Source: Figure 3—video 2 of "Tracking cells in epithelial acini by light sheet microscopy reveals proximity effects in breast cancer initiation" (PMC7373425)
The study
The authors grow acini (an epithelial cell layer around a lumen) in 3D Matrigel from primary mammary cells of TetO-MYC/TetO-Neu mice. A lentivirus delivers rtTA plus H2B-GFP to some cells only; with doxycycline (600 ng/ml), only these transduced cells can express the oncogenes MYC and Neu, within an otherwise normal epithelium. Single cells are followed for days.

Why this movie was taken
It is one example of a live, stochastically transduced acinus under doxycycline. H2B-mCherry (magenta) marks nuclei of all cells; H2B-GFP (green) marks nuclei of transduced cells, so these carry both labels. Single panel, 3D projection made in Imaris from inverted light-sheet stacks (1 µm z-spacing, one about every 10 min). Imaging began 24 h after doxycycline addition; the printed clock (h:min:s) runs from 0:00:00 to 74:11:33. The scale bar reads 30 µm in the first frame and 20 µm in the last, so the display zoom changes; judge sizes against the bar.

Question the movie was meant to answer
What do the transduced cells and the unmarked cells around them do over about three days, and does the acinus change?

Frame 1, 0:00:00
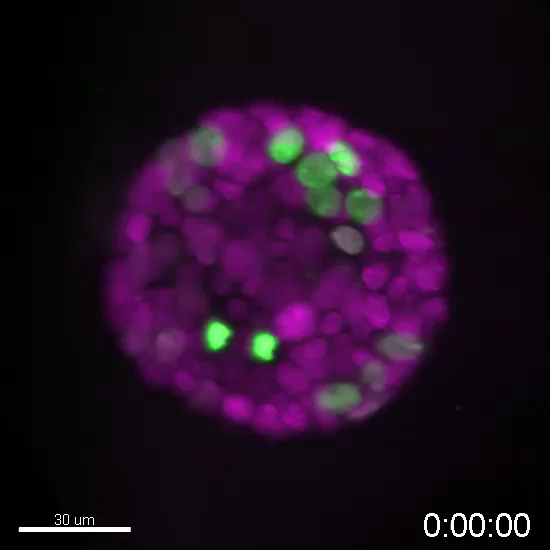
This acinus is a hollow ball of mammary epithelium. Its cells adhere to one another, anchor basally to Matrigel and face a central lumen apically, and in a mature acinus contact and matrix signals normally keep division low. H2B-mCherry reports chromatin in every cell, and H2B-GFP picks out those that received rtTA. After 24 h of doxycycline, rtTA in these cells should be driving MYC, which promotes growth and cell-cycle entry, and Neu, a receptor tyrosine kinase that feeds proliferative and survival signalling. GFP reports transduction, however, not oncogene level. The experiment asks whether scattered mutant cells proliferate, stay put, move or die when normal neighbours surround them.

At the start the epithelium is intact: nuclei form a smooth, round shell about 90 µm across, and the dimmer centre is consistent with a lumen, though a projection cannot prove it is empty. Roughly a dozen or more transduced nuclei are visible among many unmarked ones. At least five sit close together in one sector, with a fainter sixth beside them, perhaps as a small clone or as neighbours infected separately; their round, smooth outlines suggest interphase. Their GFP levels vary, probably with viral integration and expression. Two isolated, very bright, compact nuclei about 13 µm apart have condensed chromatin, and could be newly separated sisters or dying cells; later frames may tell.

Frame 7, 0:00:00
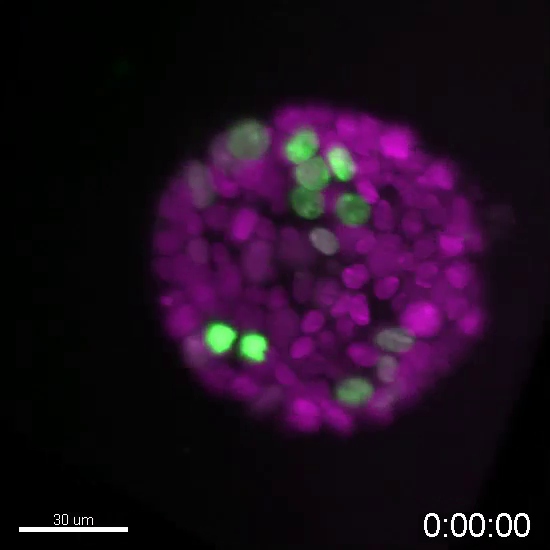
The acinus has not aged between these views: the clock still reads 0:00:00 and the display is turning the same volume, so no division, migration or death can be inferred. The rotation does help to place the cells in depth. The five clustered transduced nuclei keep together as they shift, so they are probably true neighbours in one patch of the wall, which still fits either a small clone or separate infections. A large, bright unmarked nucleus slides the opposite way, placing it toward the opposite wall. Such opposed motion fits cells arranged as a shell around a lumen, though H2B labels only chromatin and cannot show that the space is empty.

The two compact, strongly GFP-positive nuclei shift with the clustered side. Their gap narrows only through the changed viewing angle, so the earlier 13 µm is a projected minimum, not their true separation. Whether they are separating sisters or dying cells remains open.

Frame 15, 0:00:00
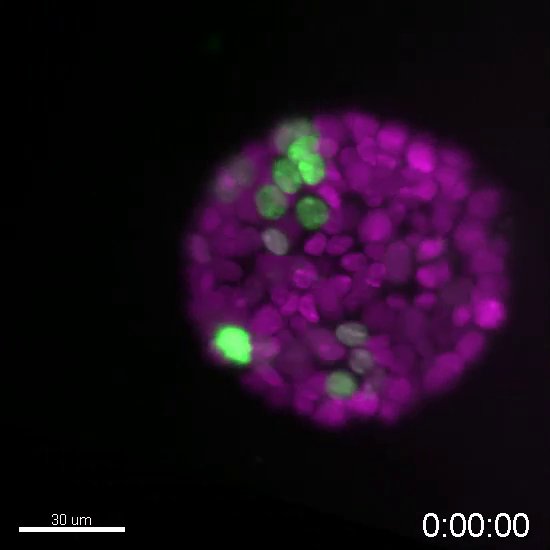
The acinus is still at the first time point, with the clock at 0:00:00 and the same volume turning, so the cells have not moved, divided or died. The two brightest GFP-positive cells now overlap at the edge of the epithelium, but their nuclei have not fused; one lies in front of the other. Seen edge-on there, they seem to sit side by side within the wall rather than one shed into the lumen. If they are sisters, that arrangement would fit a division in the plane of the epithelium, which keeps both daughters in the layer, but neighbours infected separately would look the same.

Both chromatin masses are compact and far brighter than other transduced nuclei, as condensed chromatin would be, but near-saturated GFP hides their texture, so very high expression could add to the effect. The clustered transduced cells remain adjacent to one another, with mottled, rounded interphase-like nuclei, and show no sign yet of disrupting the surrounding epithelium.

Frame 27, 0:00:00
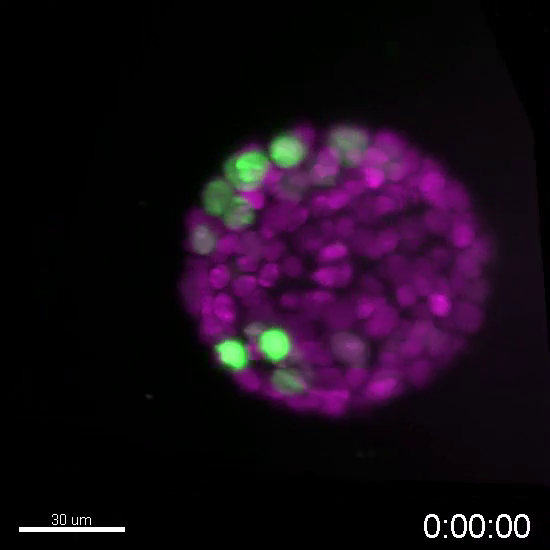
The acinus is still at its first time point, and only the viewing angle has changed, so no cell has moved, divided or died. Seen edge-on, most of the clustered transduced cells line up along the outer wall, side by side rather than heaped toward the interior. After 24 h of doxycycline they therefore still appear to sit within the epithelial layer, although overlap in depth could hide an inner cell. Keeping this position probably reflects intact adhesion to neighbours and matrix, neither of which is labelled.

The two brightest transduced nuclei have come apart in this view, confirming that they are separate, with centres about 12 µm apart in projection and a clear gap between them. Both look rounded from this angle, about 8 µm across, but a flat chromatin plate seen partly face-on would too, so this view cannot separate recent sisters from two compact interphase nuclei or early death. GFP saturation still hides their chromatin texture, so only other angles and later behaviour can settle this.

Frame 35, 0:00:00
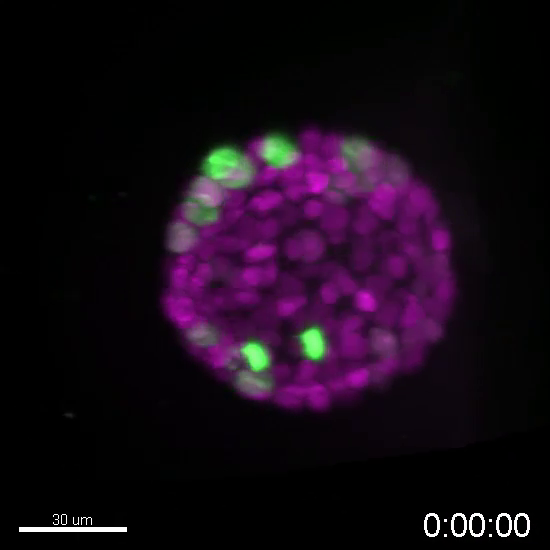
The acinus is still at its first time point and only turning, but this angle favours a cell caught in late mitosis. The chromatin masses of the two brightest transduced cells now look narrow, about 6 by 9 µm, with long axes roughly parallel and set across the line joining them, whose centres lie about 16 µm apart. Two flattened, equally bright masses facing each other suggest sisters in late anaphase or telophase, when the spindle has pulled chromatids apart and chromatin is still compact. The rounder views were probably closer to face-on. GFP saturation and stretching along the optical axis still leave this unproven, and one mitosis could not be credited to MYC or Neu.

In the clustered patch, one transduced nucleus looks paler because an unmarked nucleus now overlaps it, not because it lost GFP. Transduced cells there thus probably have normal neighbours close by, and the wall remains smooth.

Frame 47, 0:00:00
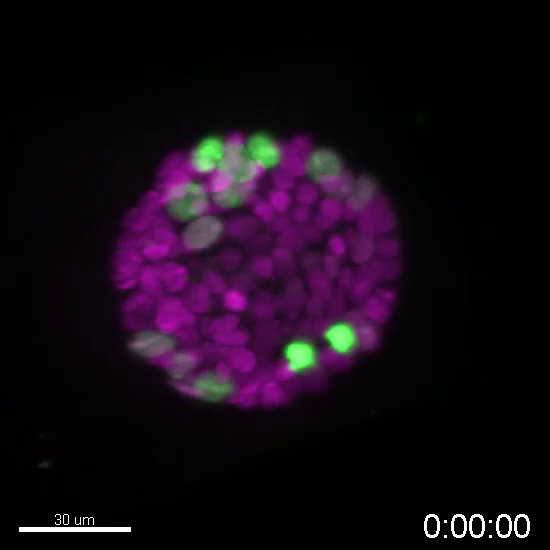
The acinus remains at its first time point and is only turning, so no cell has divided, moved or died. The clustered transduced cells are now seen closer to face-on and spread across the wall as a patch of at least six. Unmarked nuclei overlap or lie among them, which fits mutant cells still mixed with normal neighbours, though some of that overlap is depth. Two nuclei in the patch are much brighter in GFP than the rest. A single clone would share its viral insertions and usually vary less, so separate infections look somewhat likelier.

The two brightest transduced nuclei again look rounded, about 8 µm across, and their projected spacing has fallen from 16 to 12 µm. Widening as the gap foreshortens is what facing late-mitotic plates would do when tilted toward the viewer, but optical-axis stretching could mimic it, so sisterhood stays unproven.

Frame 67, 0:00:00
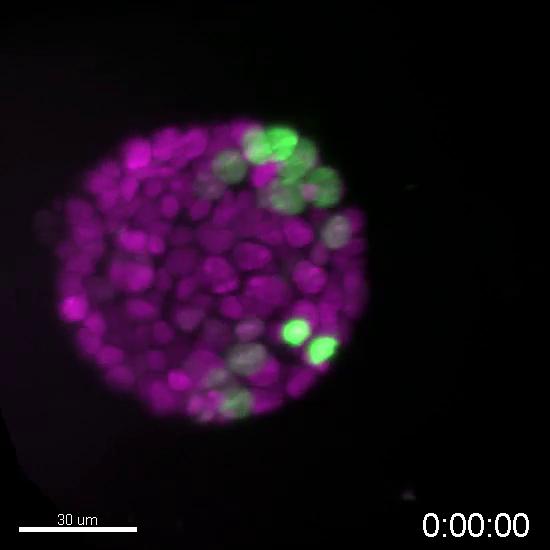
The acinus is still at its first time point and only turning, so no cell has divided, moved or died. A broad, almost wholly unmarked stretch of epithelium now faces us. Its oval nuclei, roughly 9 µm long and showing uncondensed chromatin, form an orderly sheet, as expected of mostly interphase cells in an intact layer. Transduction is therefore patchy, leaving normal cells whose neighbours are mainly normal alongside others bordering mutant ones, a useful internal comparison for later. The patch of mutant cells has turned back to the edge, with at least one bright unmarked nucleus apparently among them.

The two brightest transduced nuclei cross sides, closing to about 5 µm in projection and reopening to about 8 µm, so they lie at different depths. Both look rounded here, which fits late-mitotic plates turned partly face-on, but equally fits two separate compact nuclei.

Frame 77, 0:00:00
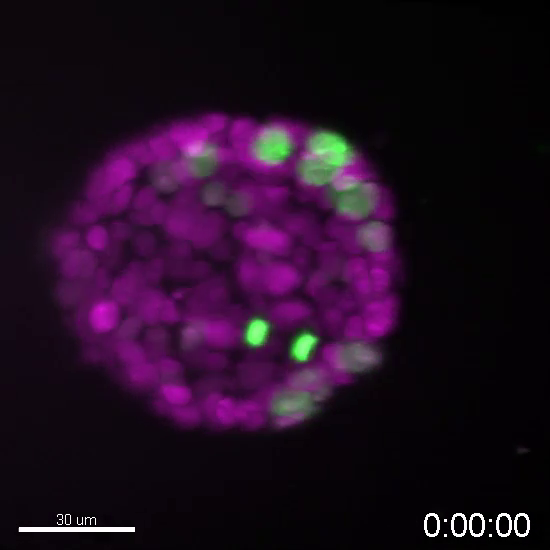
The acinus is still at its first time point and only turning, so no cell has divided, moved or died, but this angle strengthens the case that one transduced cell was caught in late anaphase or telophase. As the projected gap between the two brightest nuclei widens from about 8 to 13 µm, both turn from rounded to narrow, with long axes roughly parallel and set across the line joining them, as facing chromatid plates should. Many neighbouring nuclei look elongated nearly at right angles to this, so optical stretching, which would lengthen all nuclei the same way, is now a weaker explanation. Saturated GFP still hides chromosome detail, and the division, if real, need not be driven by MYC or Neu.

The patch of mutant cells is looser than its crowded view implied: bright transduced nuclei separate, with unmarked nuclei nearby, consistent with mutant and normal cells sharing an intact wall. Two faint GFP-positive nuclei also show, underlining how unevenly the reporter is expressed.

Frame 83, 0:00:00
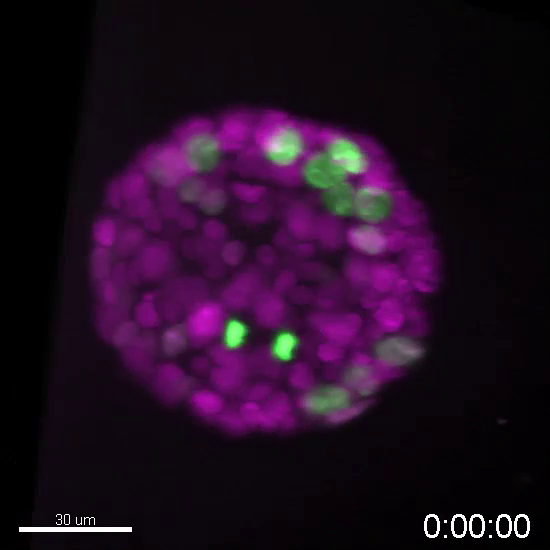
The acinus is still at its first time point and only turning, so no cell has divided, moved or died, but the telophase reading holds up. The two brightest transduced nuclei stay narrow, roughly parallel and about 13 µm apart through this turn, as separated sister chromatid masses should. One looks slightly indented on the face away from its partner. In many late-anaphase and telophase cells that polar face is hollowed where chromosomes curve around the spindle pole, though GFP saturation makes so small a feature weak evidence. The pair should soon decondense into two larger interphase nuclei if this is right, or fragment if the cells are dying.

In the patch of mutant cells, one apparent nucleus resolves into two, so overlap had hidden another transduced cell. Several nuclei there show darker spots inside the GFP, probably nucleoli, where H2B is sparse. Nucleoli disassemble in mitosis, so these neighbours are most likely in interphase.

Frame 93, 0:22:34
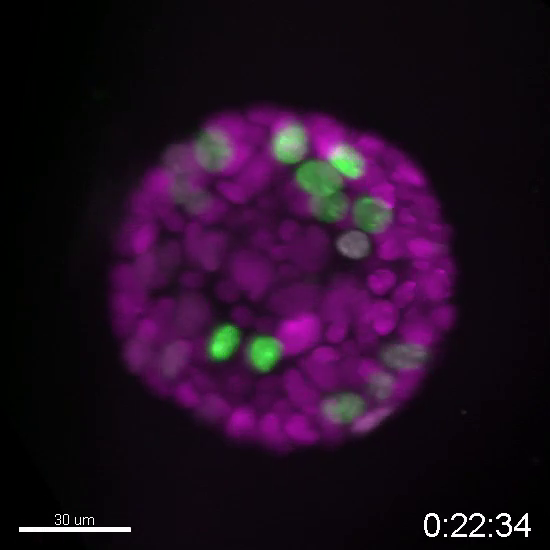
The clock finally advances, and the transduced pair behaves like sister cells leaving mitosis. At 5:40 their chromatin is still compact and intensely GFP-positive. By 22:34 each mass has swelled from about 6.5 by 7.5 µm to roughly 7 by 9 µm, become smoother and more oval, and dimmed enough to show internal texture. Decondensation, which normally accompanies nuclear-envelope re-formation and protein import, spreads the same H2B through a larger volume, so the dimming need not mean lost GFP. Dying nuclei would more likely shrink or fragment, so early death is now unlikely.

The sisters' centres also close from about 13 to 11 µm, mostly after the turning had nearly stopped. The daughters are probably relaxing as the spindle disassembles and they respread among neighbours, though slight residual rotation may contribute. Their similar GFP fits shared inheritance of one set of viral insertions.

The patch of mutant cells keeps its arrangement and the wall stays smooth, so this division caused no visible disruption.

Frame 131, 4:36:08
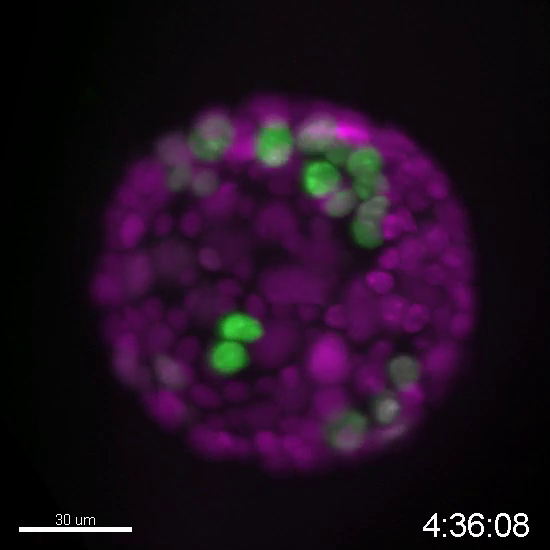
The mutant patch is now adding cells fast, with two and probably three divisions inside about 80 minutes. At 0:48 one nucleus turns clumpy, as in prometaphase, and two smaller, smooth daughters replace it by 1:13. A second is clumpy at 1:30–1:38 and then elongates and dims, probably dividing with its daughters overlapping in depth. A third is clumpy at 1:55 and by 2:04 has become two flat, parallel chromatin plates facing each other, an anaphase. All leave smooth nuclei and no fragments, so this is mitosis rather than apoptosis. The patch goes from six visible nuclei to about nine. Entry so close together fits a shared growth drive, as MYC and Neu would supply, but neither is measured.

The earlier sisters have normal-looking oval nuclei and stay paired, confirming that they survived. Their axis swivels, most sharply after 3:03, and their spacing falls to about 8 µm in projection. A large unmarked nucleus once beside them is now over 20 µm away, so cells are probably exchanging neighbours, with some turning of the acinus possible.

The acinus widens steadily from about 92 to 102 µm. A few divisions cannot readily explain that; lumen fluid uptake or cell spreading might. The wall remains smooth.

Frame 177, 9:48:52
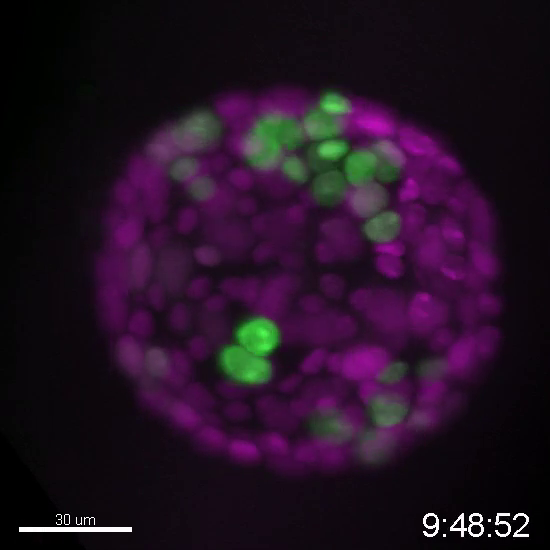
Transduced cells are now dividing at several sites, so proliferation is not confined to the mutant patch. In the patch, one cell is in late division at 5:44, with two compact bright masses, while a neighbour is clumpy; by 6:01 both have resolved into paired nuclei. A narrow metaphase-like plate at 9:32 gives way by 9:48 to two flattened masses about 12 µm apart, an anaphase or telophase. The patch gains nuclei and spreads, though changing overlap inflates the count.

A second, fainter transduced group across the acinus does the same. One nucleus condenses by about 4:53 and is two about 15 minutes later. Another, single at 6:09, turns clumpy and by 7:08 is two smaller ones, which move from about 6 to 11 µm apart and survive, as daughters settling among neighbours would.

The original sisters swivel and briefly overlap, but stay together. Their nuclei enlarge to about 10–12 µm long, consistent with interphase growth, with no second division yet.

The acinus widens from about 102 to 107 µm and stays smoothly rounded. Added cells may contribute, but lumen fluid or spreading remains plausible. These divisions fit MYC/Neu activity, without proving it.

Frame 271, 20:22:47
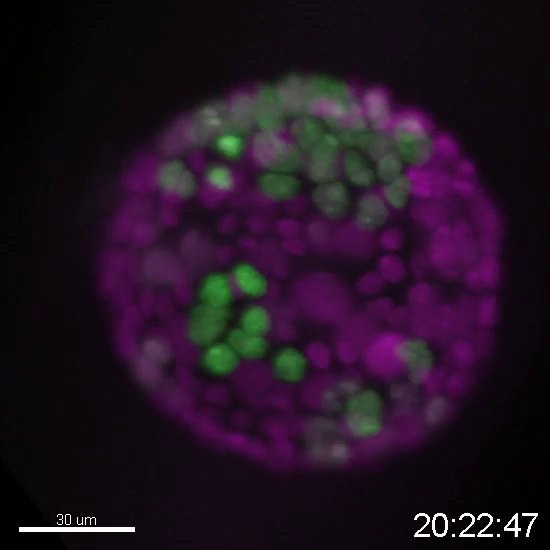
The bright sister pair has become a rapidly expanding clone. Both sisters divide almost together, one clumpy at 10:40 and all four compact daughters present at 11:05. These re-form rounded nuclei until 18:33, when two show a ragged mass and a narrow plate, fitting prometaphase and metaphase; both are in anaphase at 18:50. A third condenses at 19:15, and the fourth lines up as a plate at 19:57 and separates at 20:06. All four have thus divided or begun to, and seven or eight nuclei are visible by 20:22. The cycles last roughly 11 h and then 7.5–9 h, fast for mammalian epithelium. That fits MYC shortening G1 with Neu supplying mitogenic signals, although neither was measured. The relatives stay neighbours while spreading and shuffling, so adhesion is probably retained but remodelled.

The mutant patch becomes more crowded and extends further along the wall, with repeated compact paired chromatin masses showing continued division. Its GFP dims, perhaps through dilution or bleaching.

Unmarked cells show no clear comparable expansion. The acinus peaks near 109 µm at about 14 h and is about 106 µm by 20:22, so mutant cell number is rising without matching growth in diameter, implying tighter packing, at least locally.

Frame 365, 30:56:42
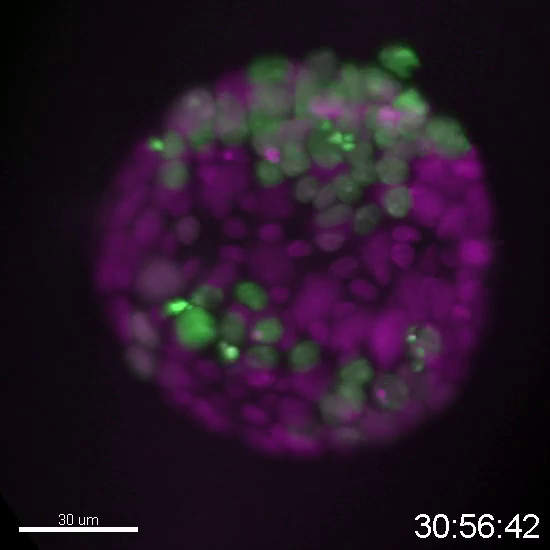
Death now accompanies division among the transduced cells, and in the bright clone it follows mitosis closely. The clone reaches eight nuclei, but the two daughters born at about 20:06 look smooth until 21:13 and are both jagged and intensely GFP-positive by 21:30. Sisters dying together an hour after birth suggests that they inherited the same damage or death signal. One is cleared within about two hours; the other's remains persist to 30:56. Six intact relatives remain. Near 29:10–29:40 two divide, one through a clear plate, while a third turns ragged and shrinks to a bright body by about 30:30, so the clone stands at seven. MYC promotes apoptosis in several tissues as well as proliferation (PMC2409914), but light damage is an alternative.

Small bright GFP fragments also appear in the mutant patch and in at least one cell elsewhere. A few compact mCherry-only bodies hint that some unmarked cells die too.

The mutant patch extends along the wall and its outline becomes lumpy from 22:12. At about 30:32 a clumpy nucleus at its rim becomes two flat masses 13 µm apart, with one outside the contour. This is a division aimed across the epithelium, which pushes one daughter basally, rather than a migrating escapee. The unmarked wall remains smooth, and the acinus narrows slightly to about 103 µm.

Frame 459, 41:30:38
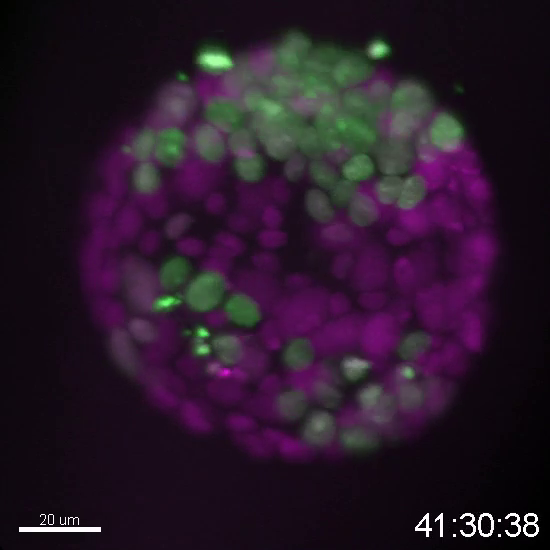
The bright clone is now losing cells. Its large, very bright nucleus forms a dense plate at 34:20 and two daughters by 34:45, a clear division, but neither daughter lasts: the lower fragments at 36:09 and is nearly cleared by 37:00, and the upper breaks up between 40:57 and 41:05, leaving the old jagged body it had overlapped. Another relative is fragmented by 33:03 and gone within about an hour. Intact nuclei fall from about seven to five, so death now outpaces division here. In the involuting mammary gland, neighbouring epithelial cells engulf most corpses (PMC3022573), and the quick loss of some remains here would fit that, although the jagged body's persistence shows that clearance is uneven.

The fate differs elsewhere: the mutant patch grows denser and keeps dividing, and a second transduced cluster gains nuclei, from about six to eight or nine, despite some fragments.

The daughter pushed outward at the patch rim is back within the contour by about 31:13, so an outward division need not mean escape. From about 40:06, clumpy bright nuclei at the rim are followed by compact bodies outside the patch, still present at 41:30. They are probably dying cells shed basally, although living escapees are possible. The acinus remains about 104 µm wide, and its unmarked wall stays orderly.

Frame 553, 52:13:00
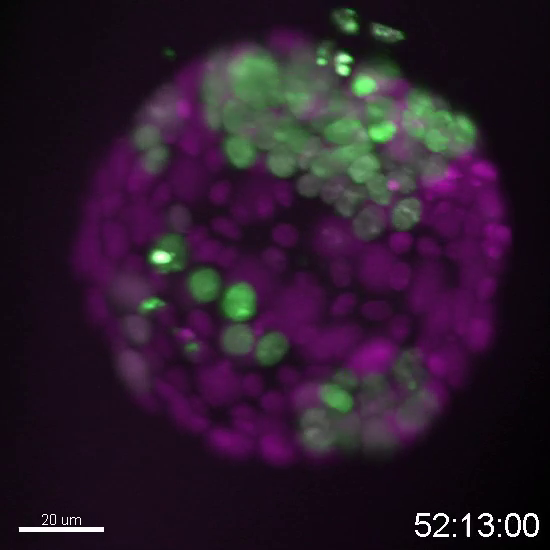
Transduced cells keep dividing, but many are lost almost as fast as they form. In the bright clone, the largest nucleus condenses into a ragged plate by 44:45 and is replaced by two nuclei by 45:10, lifting the intact count from five to six. By 49:41 one of the two upper relatives has become a small, intensely GFP-positive mass. It is still compact at 52:13, too long for ordinary mitosis, so it has probably died and returned the clone to about five. It overlaps a neighbour, but engulfment cannot be shown.

Outside the mutant patch, more bright bodies appear and break into granules. This favours dying cells shed basally over living escapees. Another transduced cell, beside the patch, fragments by 46:43 and has disappeared by 48:33, so not all debris lingers.

The patch still divides, with paired compact masses at several times, including two 12 µm apart at its inner side at 47:42 and another pair at 52:13. Yet its projected area, which roughly quadrupled from about 450 µm² at the start, has levelled off at about 1,800–1,900 µm². Loss probably now balances much of its division, although crowding in depth would also hide growth. The acinus, at about 103 µm, has not grown, and its unmarked wall stays orderly.

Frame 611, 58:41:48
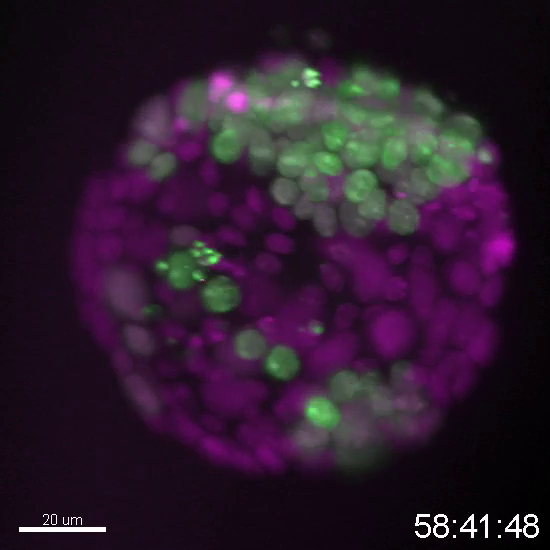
The bright clone is shrinking even though its cells still try to divide. Its brightest intact nucleus enlarges and stays smooth to 57:09, turns ragged by 57:34, as on mitotic entry, and by 57:51 has gone, with bright GFP-positive fragments scattered over and between its relatives. No daughter pair appears, and four intact nuclei remain instead of five. It therefore probably died during early mitosis, although a ragged nucleus could also be apoptosis beginning. MYC can prime cells to die in or just after a faulty mitosis, as shown when antimitotic drugs disturb division (PMC6731591), but no spindle is seen here. The granules gathered around a neighbouring nucleus by 58:41 are mostly this cell's remains, perhaps inside that neighbour; the older compact corpse is smaller but still distinct.

The mutant patch stays crowded. A fragmented, double-labelled nucleus appears by 56:43 and is gone by 58:41, a quick local death. The debris shed outside fades almost completely, and the end bulge flattens as the patch spreads along the wall. A compact mCherry-only body beside the patch persists for five hours and is joined by a second, suggesting that unmarked cells die too. The acinus is about 101 µm wide and the unmarked wall orderly.

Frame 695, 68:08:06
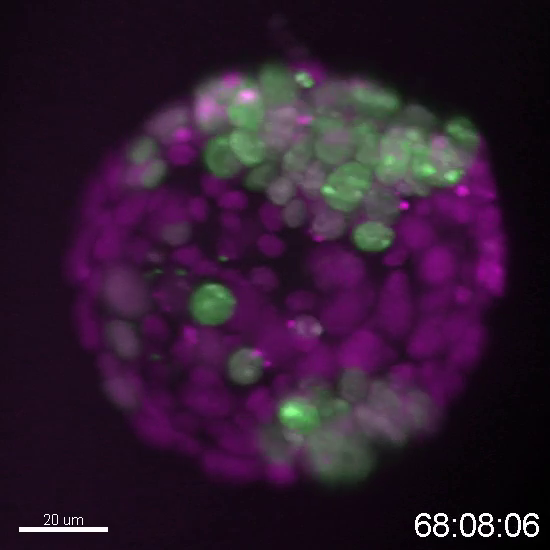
The bright clone is collapsing: only two of its four intact nuclei remain. One stays intact until 66:18, then by 66:35 is replaced by intensely GFP-positive fragments about 7–11 µm away. By 68:08 only a pale, speckled body remains there, its GFP-to-mCherry ratio having fallen by about 40%. Its relative beside the old debris is ragged at 66:35 and gone by 68:08, leaving a few granules. Such rapid loss fits apoptosis and fast clearance, probably by engulfing neighbours, though these are unlabelled.

Cells in the mutant patch still divide and die. At its inner edge, a nucleus with clumpy chromatin at 61:47, resembling prometaphase, has resolved by 63:29. Nearby, double-labelled fragments appear at about 64:20–64:37, and within half an hour mCherry-only specks occupy the same place. Lysosomal acid quenches GFP but not mCherry (PMC6961211), so such specks are probably digested transduced corpses, weakening my inference that unmarked cells die. Specks of this kind multiply around the mutant cells, from a few per view before 58 h to about ten. The patch no longer gains area, and the acinus narrows to about 98 µm, with an orderly unmarked wall.

